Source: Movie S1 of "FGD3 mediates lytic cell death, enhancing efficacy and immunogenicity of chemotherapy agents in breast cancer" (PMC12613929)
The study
The authors treat cultured human breast cancer cells with ErSO, a preclinical anticancer compound used to induce necrotic cell death, and compare cells with normal, raised (overexpression) or absent (knockout) FGD3.

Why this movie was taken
It is one of three matching live recordings, one per cell type: MCF-7 (S1), FGD3-overexpressing MCF-7 (S2) and FGD3-knockout MCF-7 (S3). This one should be the unmodified MCF-7 cells. Cells were loaded for 1 hour with 2.5 µM Fluo-4 AM, a calcium dye (green, brighter when calcium inside the cell rises), then given 10 µM ErSO and immediately placed in a small incubator for imaging. Single panel. The printed clock runs from about 21 s to 5 min 1 s, with frames probably about 10 s apart. Scale bar 65.8 µm.

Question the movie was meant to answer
Does calcium inside MCF-7 cells change after ErSO is added, and if so, when and in which cells?

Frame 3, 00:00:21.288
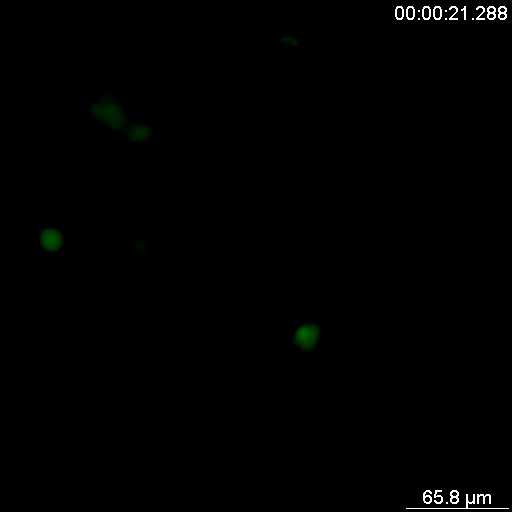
MCF-7 cells are estrogen receptor α (ERα)-positive breast cancer cells that normally keep cytosolic calcium near 100 nM, far below the levels in the medium and endoplasmic reticulum (ER). SERCA pumps return calcium to the ER, plasma membrane pumps expel it, and IP3 receptors are a main gate for its release. In earlier work on ErSO and its forerunner BHPI, the drug acts through ERα to overactivate the anticipatory unfolded protein response: phospholipase Cγ makes IP3, ER calcium escapes (PMC6013567), and sodium entry through TRPM4 helps swell and kill the cell (PMC11869136). This recording tests the early calcium step. Esterases inside living cells trap Fluo-4, which brightens as it binds calcium.

Calcium probably starts to climb at once in the first responders. Between 1 and 21 s the round compact cell about doubles its Fluo-4 signal, the angular one gains about a fifth, and a touching pair or small group emerges from darkness. All remain dim at 21 s, with the two compact cells, about 15 µm across, the strongest. Their head start may mean higher calcium, but more dye or greater thickness from rounding could also explain it, because Fluo-4 reports intensity rather than absolute concentration. Other cells probably lie unseen in the dark areas at low calcium. ErSO is already present, so even the first frame is an early reference, not a true pre-drug baseline.

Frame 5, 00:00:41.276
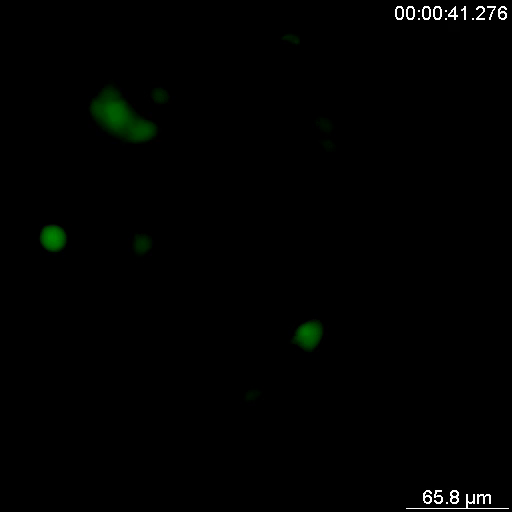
Cytosolic calcium is probably climbing further in the MCF-7 cells, as release from the ER, entry from the medium, or both outpaces SERCA and plasma membrane pumping. Over 20 s Fluo-4 brightens step by step, most clearly in the touching pair or group, where the dim junction fills in and the larger part becomes brightest at its centre, probably where the cell is thickest, around the nucleus. The compact cells brighten too, so their signal is not just fixed dye or thickness. The faint cell between them strengthens, and several previously dark cells or cell parts emerge.

The gradual, uneven rise fits early IP3-driven ER release, with cells differing in IP3 production, receptor sensitivity or dye load, but Fluo-4 cannot identify the source. One faint sliver barely changes, which argues against a uniform gain in illumination, although a focus shift could contribute. The larger outlines may simply be dim edges becoming detectable, so they do not establish swelling.

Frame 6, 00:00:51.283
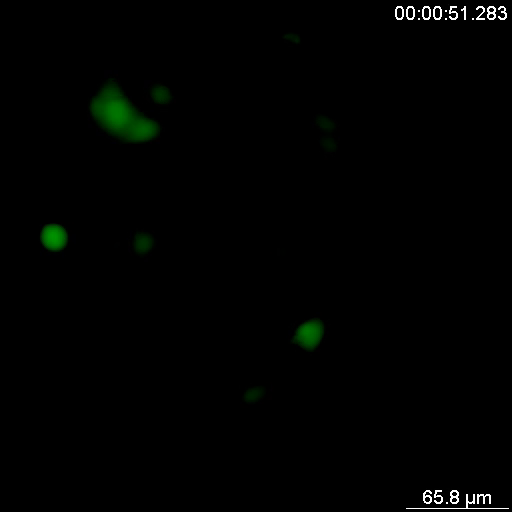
The MCF-7 cells are still accumulating cytosolic calcium, with no sign yet that SERCA and plasma membrane pumps have restored balance. In these 10 s Fluo-4 brightens modestly again in the touching group, both compact cells and most of the faint cells, and none falls back. A typical IP3-driven spike rises within seconds and then decays as the receptors close and pumps clear the cytosol. This slower climb, now about 50 s long in the round compact cell, looks more like continuing release or entry that outpaces removal, as expected if ErSO keeps phospholipase Cγ active, although a plateau or decline could still follow.

Cells that do not touch brighten together, and no front crosses the group, which favours a shared stimulus in the medium over a signal passed from cell to cell. The round compact cell brightens with almost the same outline, so calcium is probably changing before any clear swelling. The faint sliver still barely responds, but slow focus drift or continuing dye activation could add to the rise elsewhere.

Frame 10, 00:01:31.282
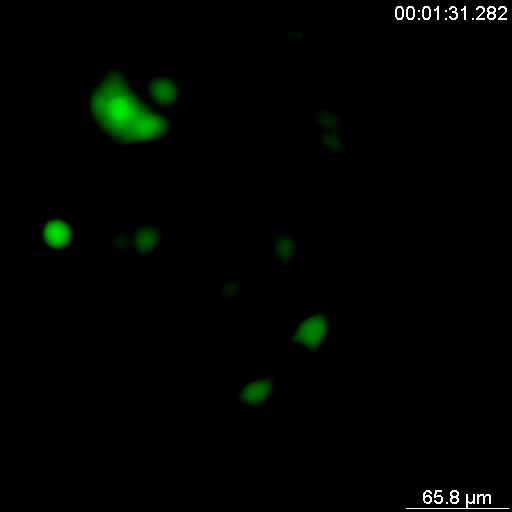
The MCF-7 cells keep accumulating cytosolic calcium, and more of them now join in. Over these 40 s Fluo-4 climbs steadily in the touching group and both compact cells, with no peak or fall. The cell near the angular compact one accelerates from faint to almost as bright as its neighbour. Three cells or cell parts that were at or below detection emerge one after another, from about 1 min onward.

These recruits are scattered, so the order still looks like cells responding to a shared drug at their own pace, not a wave. The faint pair also climbs, its lower partner about doubling from a very low signal, so even weak responders share the rise; only the sliver dims. Release this long would begin to drain the ER, so store-operated entry through Orai channels may now be helping, though the movie cannot show this. Slight drift of the field means a focus change could exaggerate some gains. The angular cell keeps its pointed corner, and the slightly wider outlines may only be brighter edges, so swelling remains unproven.

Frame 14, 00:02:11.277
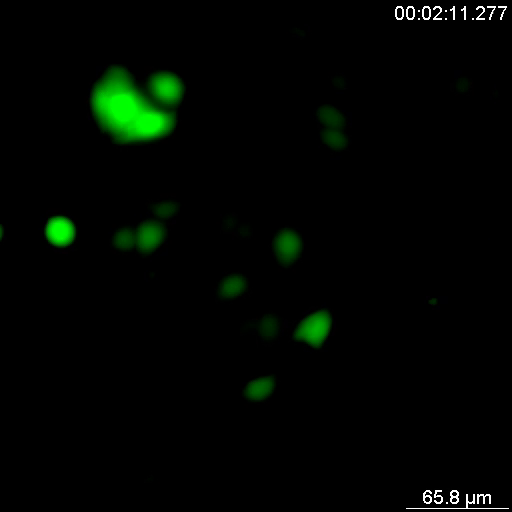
The MCF-7 cells are still driving calcium into the cytosol faster than they clear it, and the response now reaches much of the visible culture. Fluo-4 rises steadily over these 40 s in most cells. Two centres in the touching group saturate, the second about 10-20 s after the first, so at least two cells probably share that outline and any further rise there is hidden. About half a dozen cells or cell parts cross detection, mostly in the second half.

Not every cell follows: the one that accelerated below the angular cell now stalls or dims slightly, perhaps as its pumps catch up or its ER store runs down. Some recruits appear beside active cells, so local ATP or gap-junction signalling could help, but others are isolated, so a shared drug stimulus still fits best.

The round cell beside the touching group looks wider, but it also brightens, while the saturated round cell barely changes size. Calcium overload therefore still precedes any convincing swelling.

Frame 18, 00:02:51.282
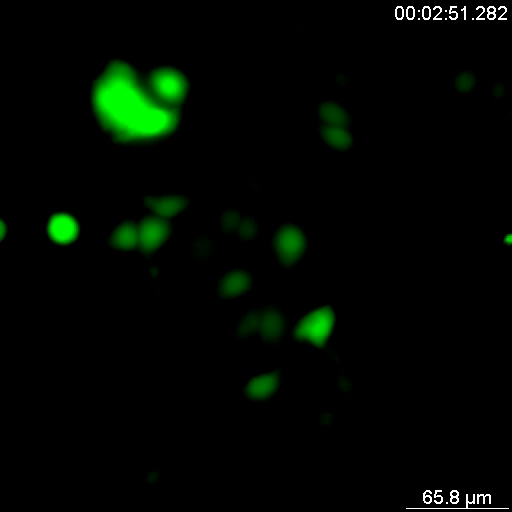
The MCF-7 cells keep losing control of cytosolic calcium, and recruitment continues nearly three minutes in. Fluo-4 rises gradually in most responders: the saturated centres of the touching group merge at about 2:21, the round cell beside it saturates at its core, and the angular cell approaches saturation. The cell below the angular one brightens again, so its earlier stall was a pause and not lasting recovery by its pumps. In the small three-cell cluster, the member nearest the saturated round cell almost doubles and catches up with its middle partner.

Faint neighbours between the brighter cells strengthen, and others emerge far from active ones, still without a travelling front. At 2:51 a thin process on the angular cell and two dim cells beyond it become visible in the same frame. This spread of onset times probably reflects differing IP3 production, store content or dye load. The cell above the small cluster gains a tapered end, probably a thin part becoming detectable, not a new protrusion.

A small bright fragment travels roughly 60 µm in 40 s, far too fast for crawling, so it is probably floating material and not a responding cell. The angular cell keeps its corners and the round cell widens only slightly, so swelling remains unproven.

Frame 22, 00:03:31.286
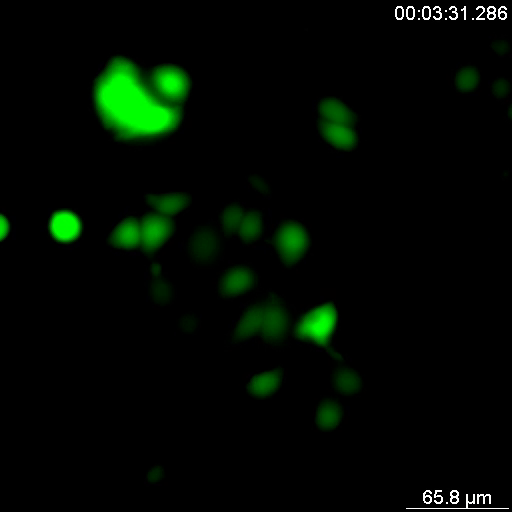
The late-responding MCF-7 cells now drive most of the calcium rise, while several earlier responders level off. Fluo-4 lifts two cells below the angular one from near-invisible to clear. They are equally faint at 2:51, then the farther one triples within 10 s and climbs more slowly, while the nearer one rises gradually and flattens at a lower level. The two-cell pairs also brighten, and a broad dim cell and an elongated one strengthen between active neighbours. In the three-cell cluster, the member nearest the saturated round cell jumps by about a fifth in the first 10 s and then holds, the middle cell gains little and the tapered cell stays flat. All three remain below the recording's ceiling, so pumping may now match release and entry there, although saturation of sparse dye could look the same.

The angular cell's thin process, faintly present before, becomes clearer without an obvious gain in length, so it probably is not new growth. It points toward the nearer recruit. Both recruits crossed detection together with the process, so their order neither supports nor excludes a signal from the angular cell, but the stronger response of the farther one does not fit a simple relay that fades with distance. The saturated round cell keeps its diameter, so high calcium still comes without convincing swelling; wider outlines of late responders probably reflect dim edges crossing detection.

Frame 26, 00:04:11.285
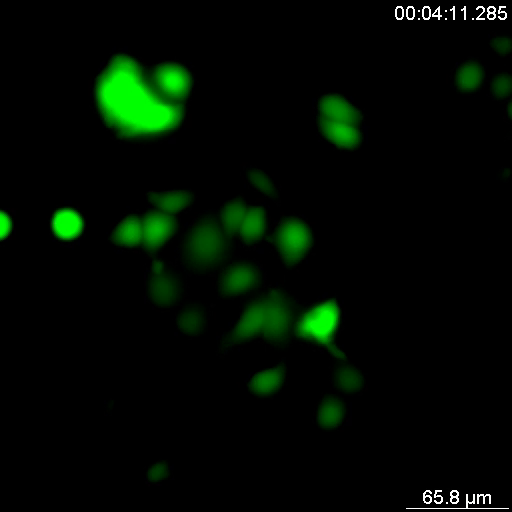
The MCF-7 response is now splitting into two phases: early cells hold calcium at a raised level while late cells are still climbing. Fluo-4 rises steadily in the broad cell beside the three-cell cluster, in the two dim cells below it, in both two-cell pairs, in the elongated cell and in the small group near the field edge. The cluster and the oval cell below the central pair stay nearly flat. The two recruits below the angular cell part ways: the nearer one levels off at a low signal, while the farther one climbs to a peak at 4:01 and is about a tenth dimmer by 4:11. Such differing courses suggest each cell finds its own balance between calcium supply and pumping, although dye load and thickness also set brightness.

None of the early responders clearly returns to its starting level, so the stimulus probably persists, perhaps sustained by store-operated entry.

The broad cell appears to widen from about 20 to 30 µm, but its soft edges brighten too, so swelling is not shown. The saturated round cell keeps its diameter, and no cell visibly bursts or suddenly loses dye, so membranes probably remain intact.

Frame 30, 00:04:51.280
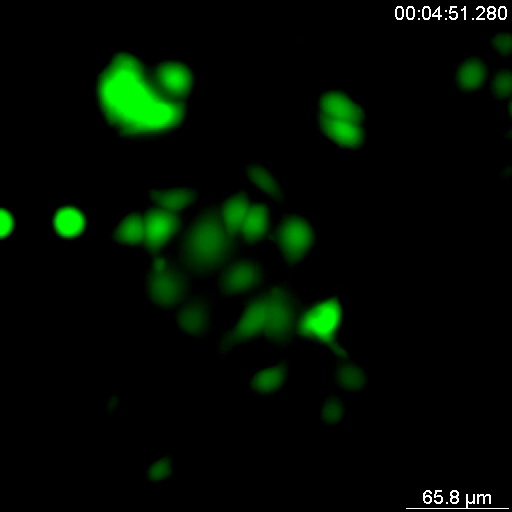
The MCF-7 response is diverging further: calcium still builds in many late cells, while a few others begin to bring it down. The farther recruit below the angular cell keeps losing Fluo-4 signal after its 4:01 peak and has lost more than 40% of it by 4:51. Its nearer neighbour holds steady, so general bleaching is unlikely. Its ER release has probably waned, letting SERCA and plasma membrane pumps catch up, although slow dye leakage or a local focus change could look the same. Its smaller outline may simply be edges dropping below detection. An early responder turns too: the round cell beside the touching group drops out of saturation and dims slightly, and the saturated area of the group itself shrinks by a few percent. Pumps may be starting to gain there as well, but a shared focus change across that corner could do the same.

Meanwhile, the broad cell, the central and upper pairs, and the two dim cells below the cluster keep brightening. The cluster's middle cell leaves its plateau after 4:31 and gains about a fifth, although the partner touching it does not, so a second phase of release or entry can start in one cell alone. The oval cell stays nearly flat.

Most cells therefore still show sustained calcium elevation nearly five minutes in, with timing set cell by cell. The saturated round cell keeps its diameter, and no rupture is visible, so the calcium rise still precedes any demonstrable swelling or death.

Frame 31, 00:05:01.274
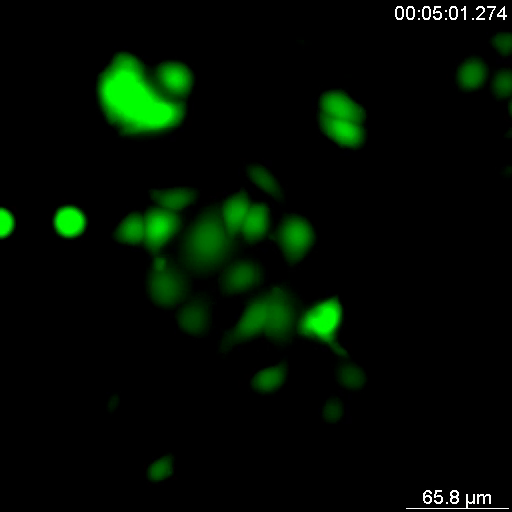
Most MCF-7 cells hold cytosolic calcium high as the recording ends, but supply and removal are not balanced in every cell. In these last 10 s Fluo-4 still climbs in the middle cell of the three-cell cluster, in both partners of the upper pair, in one of the central pair and slightly in the broad cell, so release or entry still leads there. The other cluster cells, the oval cell and the saturated round cell barely change. The farther recruit below the angular cell dims again, continuing its decline, while its nearer neighbour changes much less, and the round cell beside the touching group also slips a little further. This supports local recovery, probably pumps outpacing waning release, though dye loss or a focus change remains possible.

Across five minutes, calcium appears to rise from the first frames in the earliest responders, then cell by cell, and stays raised in most visible cells. That fits persistent IP3-driven release, probably aided by entry, but without a vehicle control this movie cannot prove that ErSO is the cause. Saturation also hides changes in the brightest cells. The saturated round cell shows no convincing enlargement and no cell ruptures. In other work a close ErSO relative roughly doubled MCF-7 cell volume within 2 h (PMC11869136), so necrotic swelling would be expected later than this recording.

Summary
Resting MCF-7 cells keep cytosolic calcium low by pumping it into the ER through SERCA and out across the plasma membrane. In earlier work, ErSO and its forerunner BHPI act through ERα to activate phospholipase Cγ, whose IP3 opens ER calcium channels (PMC6013567). Fluo-4 reports the resulting calcium but not its source.

Two compact cells and a sliver are visible at 1 s. By 21 s the round compact cell has about doubled and the touching group has emerged. Recruitment then spreads cell by cell without a travelling front. The touching group's centres saturate by about 2:11, and many dim neighbours become visible between 2:51 and 4:11. Some cells plateau while others climb, and most visible cells stay elevated at 5:01, so calcium supply probably matches or exceeds removal in them. One late responder peaks at 4:01 and then declines, and after about 4:11 the round cell beside the touching group dims slightly, probably as pumps begin to catch up. The saturated round cell shows no convincing enlargement and no cell ruptures, so these five minutes capture a calcium rise before any demonstrable necrosis.

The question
Partly. Calcium-dependent Fluo-4 signal rises in most visible cells: in the earliest responders within the first 20 s of recording, in many more by 2:51, and in most of the central cells by 4:11. It remains high in most at 5:01, and still climbs in several, while the farther recruit below the angular cell has lost about half its peak signal.

The movie does not show that ErSO is the cause, because it has no pre-drug period or vehicle control, and the companion recordings are ErSO-treated too. The clock's offset from drug addition is unknown, so true latency is too. Continuing dye activation or focus drift could add to the rise, cells that stay dark cannot be counted, and saturation hides the brightest cells' later course. In one companion recording, probably the FGD3-overexpressing cells, most cells peak early and lose more than a third of their signal by 5 min, so this dye can follow a fall; here most cells do not show one.

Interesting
First, touching cells do not reliably share a time course. Partners in the upper pair brighten nearly in parallel (0:51 to 5:01), as do those in the central pair, but so do some cells that do not touch, such as the broad and the elongated cell. In the three-cell cluster, the middle cell rises again after 4:31 while the partner touching it does not. Timing therefore looks set mainly within each cell, perhaps by receptor and store levels, with any role for gap junctions or shared ancestry unproven. Confidence is moderate for the pattern and low for the cause. Lineage tracking and gap-junction blockers would separate these.

Second, the farther recruit below the angular cell becomes visible in the same frame as its nearer neighbour, then rises abruptly, peaks at 4:01 and falls while the neighbour holds. It may lack sustained store-operated entry or clear calcium better. The decline is fairly certain, but recovery is less so, because dye leakage remains possible. Calcium-free medium, Orai inhibition and a ratiometric sensor with a membrane-integrity dye would test this.

Third, the saturated round cell is among the few visible at 1 s and stays round throughout. It may be mitotic, loosely attached or already stressed, and so primed to respond. This is a guess. Pre-drug imaging with DNA and viability dyes, followed by longer recording, would show whether starting state predicts response or death.

